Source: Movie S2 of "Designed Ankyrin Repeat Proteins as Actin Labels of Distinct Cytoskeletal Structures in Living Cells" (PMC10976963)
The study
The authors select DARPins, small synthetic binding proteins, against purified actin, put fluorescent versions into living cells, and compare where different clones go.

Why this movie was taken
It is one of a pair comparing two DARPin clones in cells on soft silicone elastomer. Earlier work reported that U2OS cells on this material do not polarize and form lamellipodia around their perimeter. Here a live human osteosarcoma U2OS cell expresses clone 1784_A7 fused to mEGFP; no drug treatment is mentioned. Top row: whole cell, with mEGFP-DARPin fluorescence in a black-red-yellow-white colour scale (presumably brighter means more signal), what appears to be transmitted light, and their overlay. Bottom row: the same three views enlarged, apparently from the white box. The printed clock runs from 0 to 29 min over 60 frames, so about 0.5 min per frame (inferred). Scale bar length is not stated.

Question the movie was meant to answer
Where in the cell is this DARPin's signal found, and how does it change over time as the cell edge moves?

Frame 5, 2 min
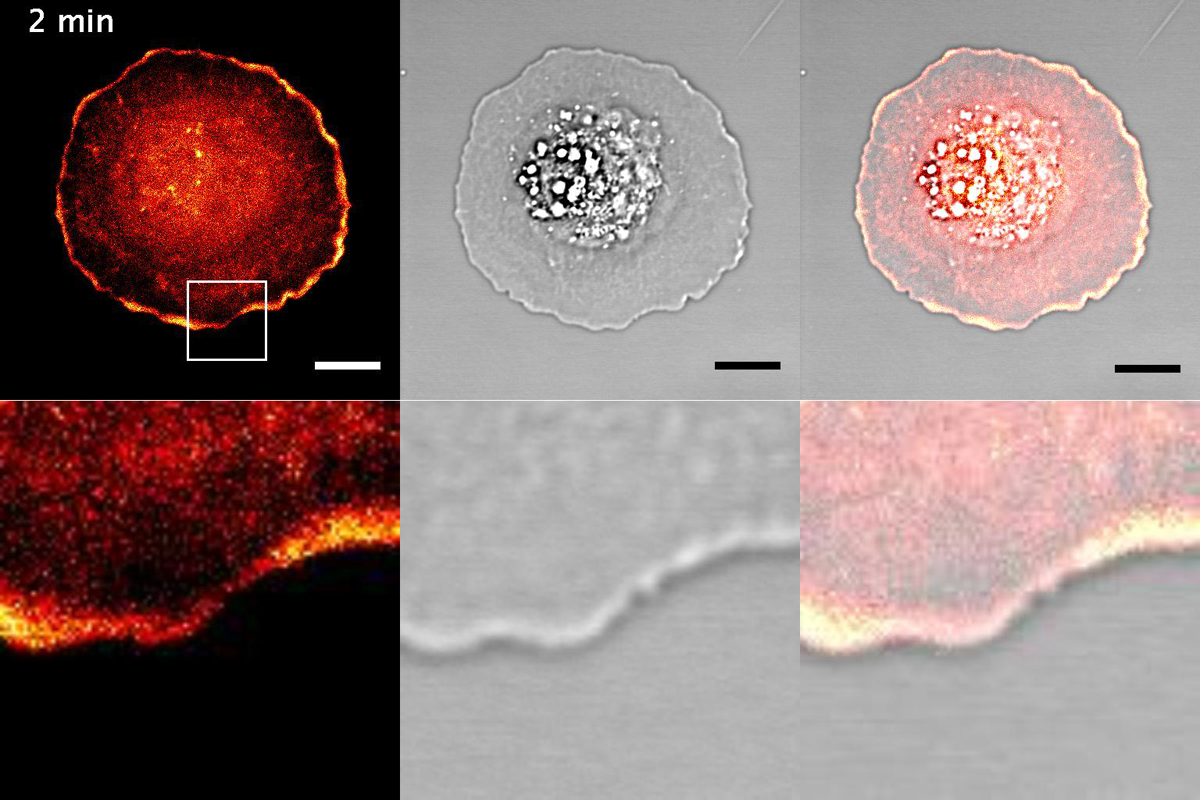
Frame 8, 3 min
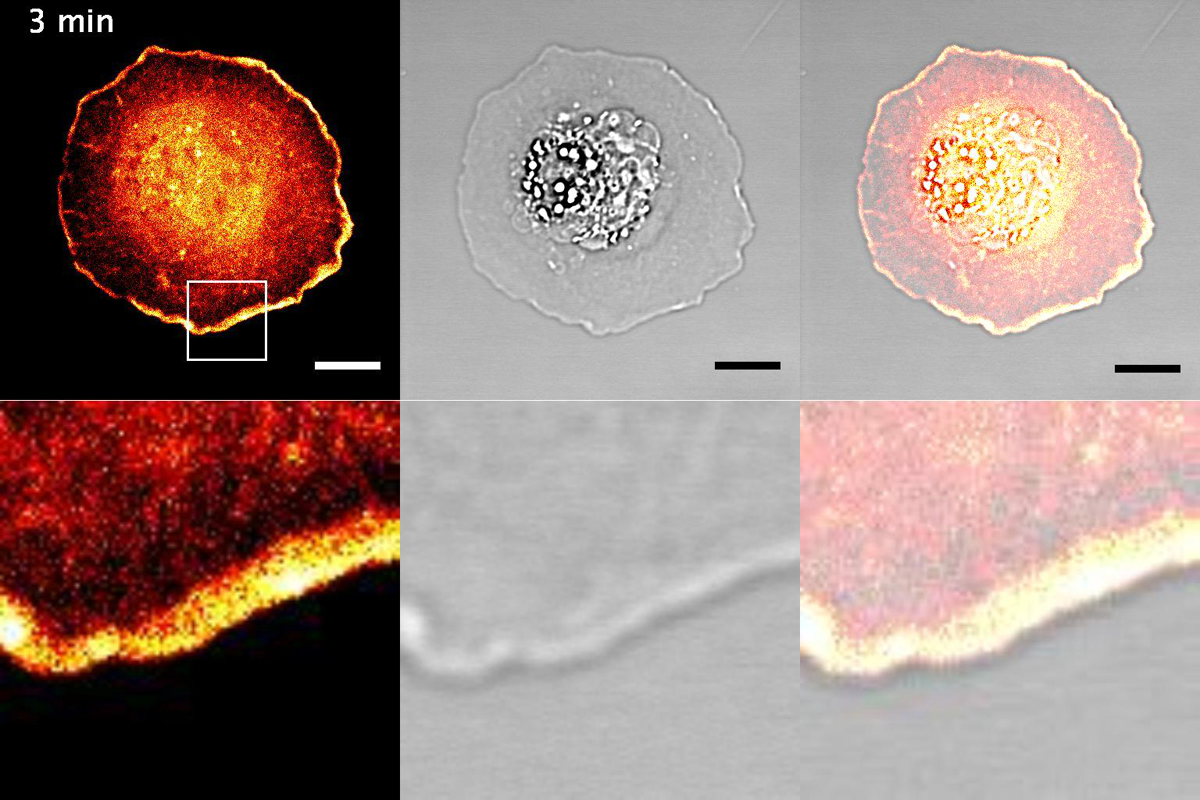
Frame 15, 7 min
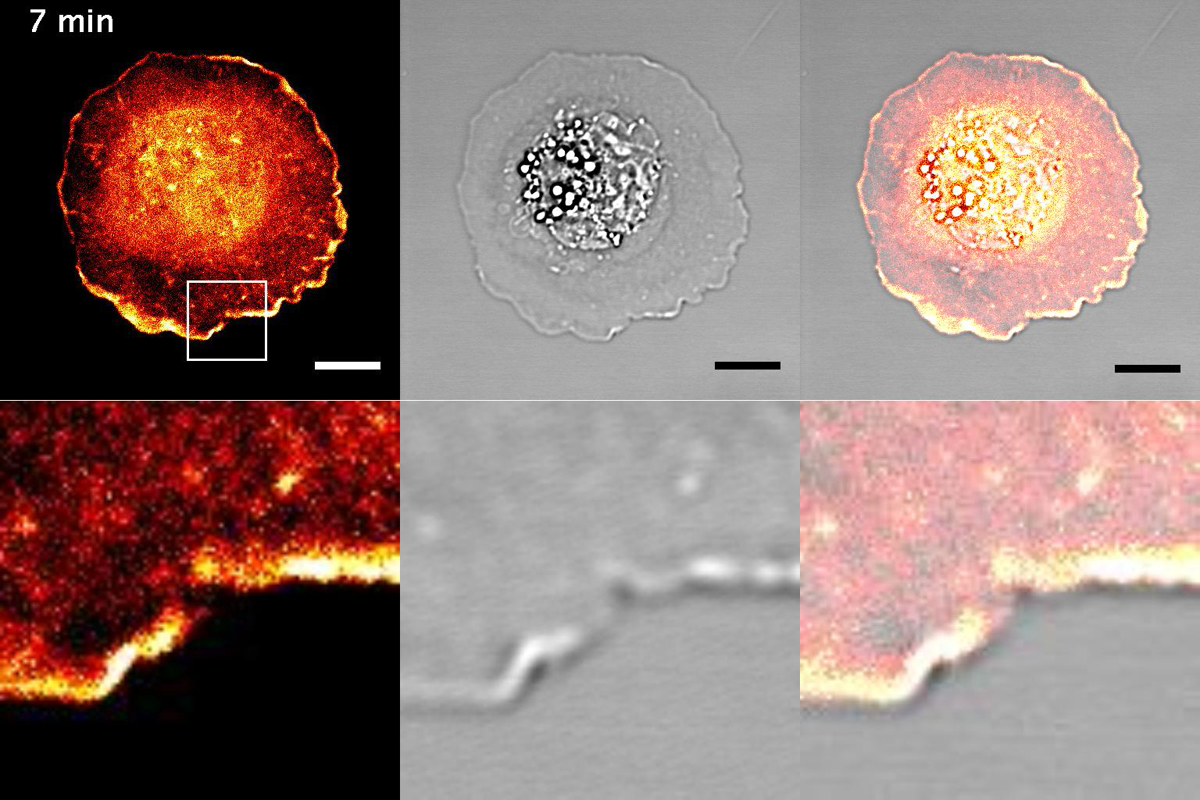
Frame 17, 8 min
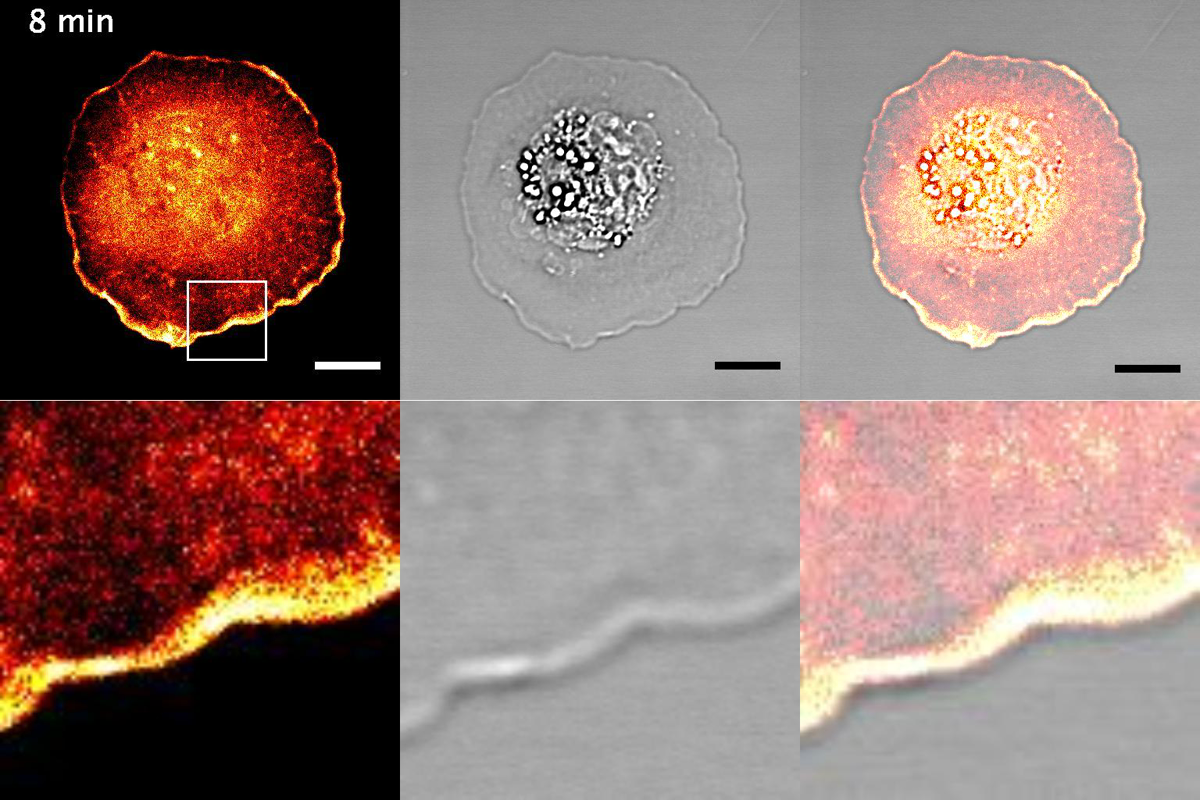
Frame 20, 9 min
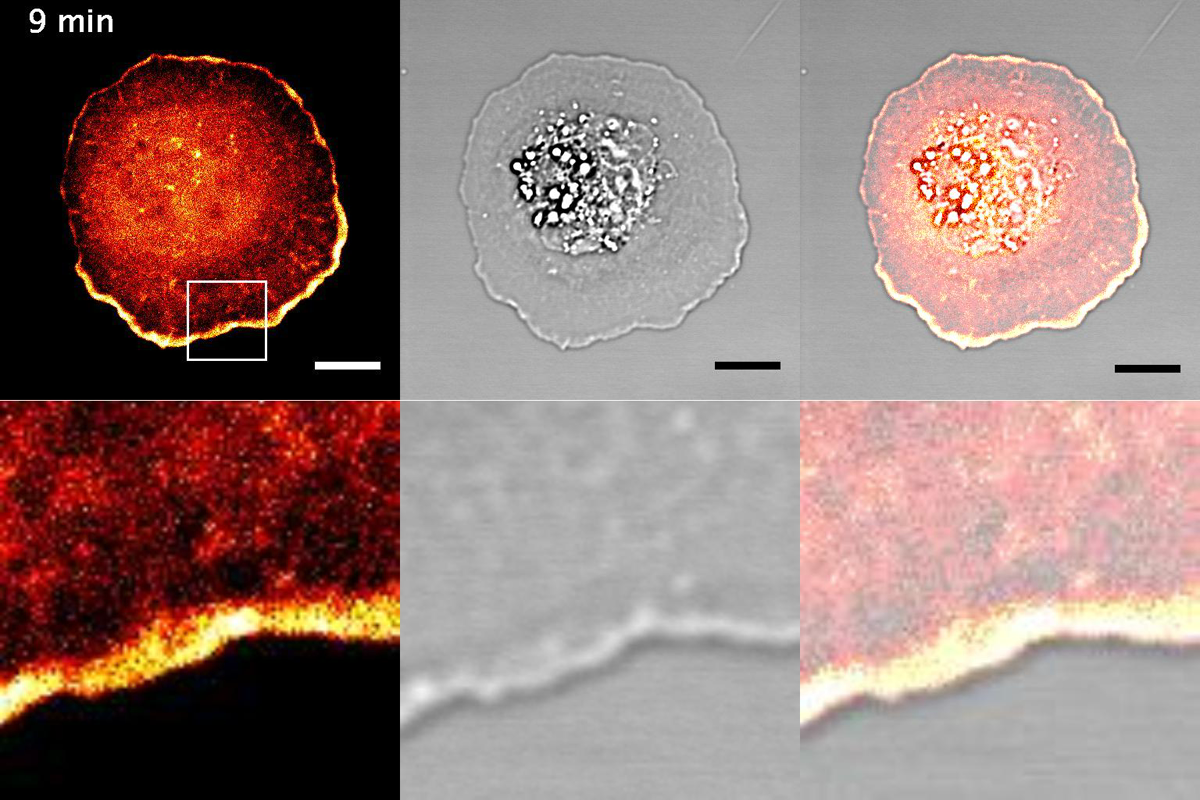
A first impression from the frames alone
The cell margin persists, notched, where the DARPin rim is almost absent. Seen: at 2 min and most clearly at 23 min, transmitted light shows a continuous edge with small notches while rim signal is nearly gone and the zone just behind is also dark. Inference: this may be a thin membrane-bounded sheet with little lamellipodial actin, its small concave arcs pinned by adhesions or retraction fibres. Alternatively, filaments remain but this clone cannot reach them, for example because they are aged, cofilin-decorated or crosslinked. The second possibility matters for the probe: absence of signal would not mean absence of actin.

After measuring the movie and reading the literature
Bright actin rim briefly vanishes, edge remains
In one cell, short stretches of the edge lose their bright actin-probe rim for a single frame (about half a minute) and then regain it, which most likely reflects ordinary collapse and regrowth of the thin actin margin, although no second actin probe was filmed to prove it.

What cannot be tested comes first: this movie has one actin probe, no membrane or adhesion marker and no z-stack, so it cannot show whether filaments are absent in the gaps or what holds the notches.

Seen. The cell edge carries a bright rim of an actin-binding DARPin. At 23 min, about 3 um of rim falls to 75 display units while the adjacent rim in the same frame is 419; that region was 522 one frame earlier and 334 one frame later. Whole-cell brightness is flat, so this is neither a focus nor a laser dip. Transmitted light still shows a notched margin. In the enlarged view there are 8 such episodes in 60 frames, all 8 lasting one frame; only the 23 min one is broad. At 2 min the whole cell dims by about 30% and the flank rim is reduced, not absent. The dark zone behind the gap is ordinary: the same trough is there when the rim has returned.

Cause, inferred. A lamellipodium collapses when branched-actin assembly stops (established knowledge). If gaps are collapses, rim brightness should follow edge motion. On average it does: rho +0.27 and +0.23 with the two preceding edge steps, outside the time-shifted null and robust to controlling for the next step. Event by event it is borderline: 5 of 8 zoom gaps follow retraction and 7 of 8 precede protrusion; around the perimeter 17 of 28 and 17 of 28; all close to the 95% limits of the null. The perimeter analysis also excludes the boxed sector that holds the 23 min gap, where the correlation with incoming motion was within the null. Movie S4, same clone, one cell on glass at 5 s, is clearer: rim against edge advance 30 s earlier gives rho 0.41, outside its null, and pale scalloped margins visibly gain and lose a rim. Movie S3's clone makes no rim. I put ordinary collapse and regrowth at 75%. Bright folds just before the gap leave about 12% for a ruffle lifting out of plane.

Probe blindness is about 5%. The clone exchanges in about 1 s, matches phalloidin and scales with cortactin down to about 1, but none of this samples a live gap.

The paper does not describe the gaps in what I read; its STED image shows a patchy rim. Cyclic lamellipodium formation and collapse is long described. The finding is real at one of the two named frames, partial at the other, and ordinary. Filming LifeAct and a membrane marker together at 5 s would settle it.

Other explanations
1. Filaments present but unreachable by this clone (aged, cofilin-decorated or crosslinked): about 5%. Untested: no second probe or cofilin stain. Against: exchange half-time 0.92 s in lamellipodia, mobile fraction near 1 (Fig 5); high phalloidin correlation (Fig 3b); labels stress fibres; follows cortactin (Fig S13c). They would have to become unreachable and reachable again within about 1 min. Fast exchange does not itself exclude a blocked epitope, and the fixed-cell data do not sample live gaps.

2. Ruffle folding up or withdrawing out of the confocal plane: about 12%. For: bright folds in transmitted light at frames 46-47 at the gap site just before it. No z-stack, so untested; it may coexist with the best explanation.

3. Focus, laser or display artefact: about 5% for frame 48 (neighbouring rim 419, whole-cell mean 228 in frames 47-49). A substantial contributor at frame 5.

4. Notch cusps held by adhesions or retraction fibres: an add-on, plausible and untested. Faint signal outside the frame 48 notch line and filament-like remnants in Movie S4 fit; there is no adhesion or membrane marker.

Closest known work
Nearest: PMC3914813 (passages opened), which reviews repeated protrusion and retraction at cell edges, with 1-2 min edge cycles and about 10 min whole-lamellipodium formation and collapse, and models filament density falling at collapse. Same: the explanation adopted. Differs: model and other cell types, no DARPin. What is left as new is only that this DARPin's rim shows such gaps in one cell on soft silicone.

PMC10976963 (source; text passages, figures and supplement pages opened): same clone, rim scaling with cortactin; fixed cells, no gaps described.

PMC4167701 (passages opened): lamellipodium cycles and filopodia shaft adhesions; bears on the notches, follows integrin.

PMC2535565 (passages opened): stepwise lamellipodium protrusion and lamellum advance.

PMC5730206 (passages opened): IQGAP1 at retracting edges; less relevant.

PMC7360965 and PMC7717565 (probe structures): search results only, not opened.

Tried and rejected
First perimeter trace jumped off the cell under the clock and used one fixed threshold across strong and weak sectors; discarded, redone with a constrained trace. Rim against incoming edge motion inside the zoom alone: within the null. Event counts with time-rolled nulls: only borderline. S4 correlation first reported without a null; rerun with one, where only the 30-s-earlier lag is clear and the 60-s lag marginal (0.22, null to 0.20). A specially dark zone behind gaps: rejected. Literature searches for actin-free edge gaps and U2OS on silicone gave no closer case. Movies S5 and S6 not opened (drug arrest; blebs).

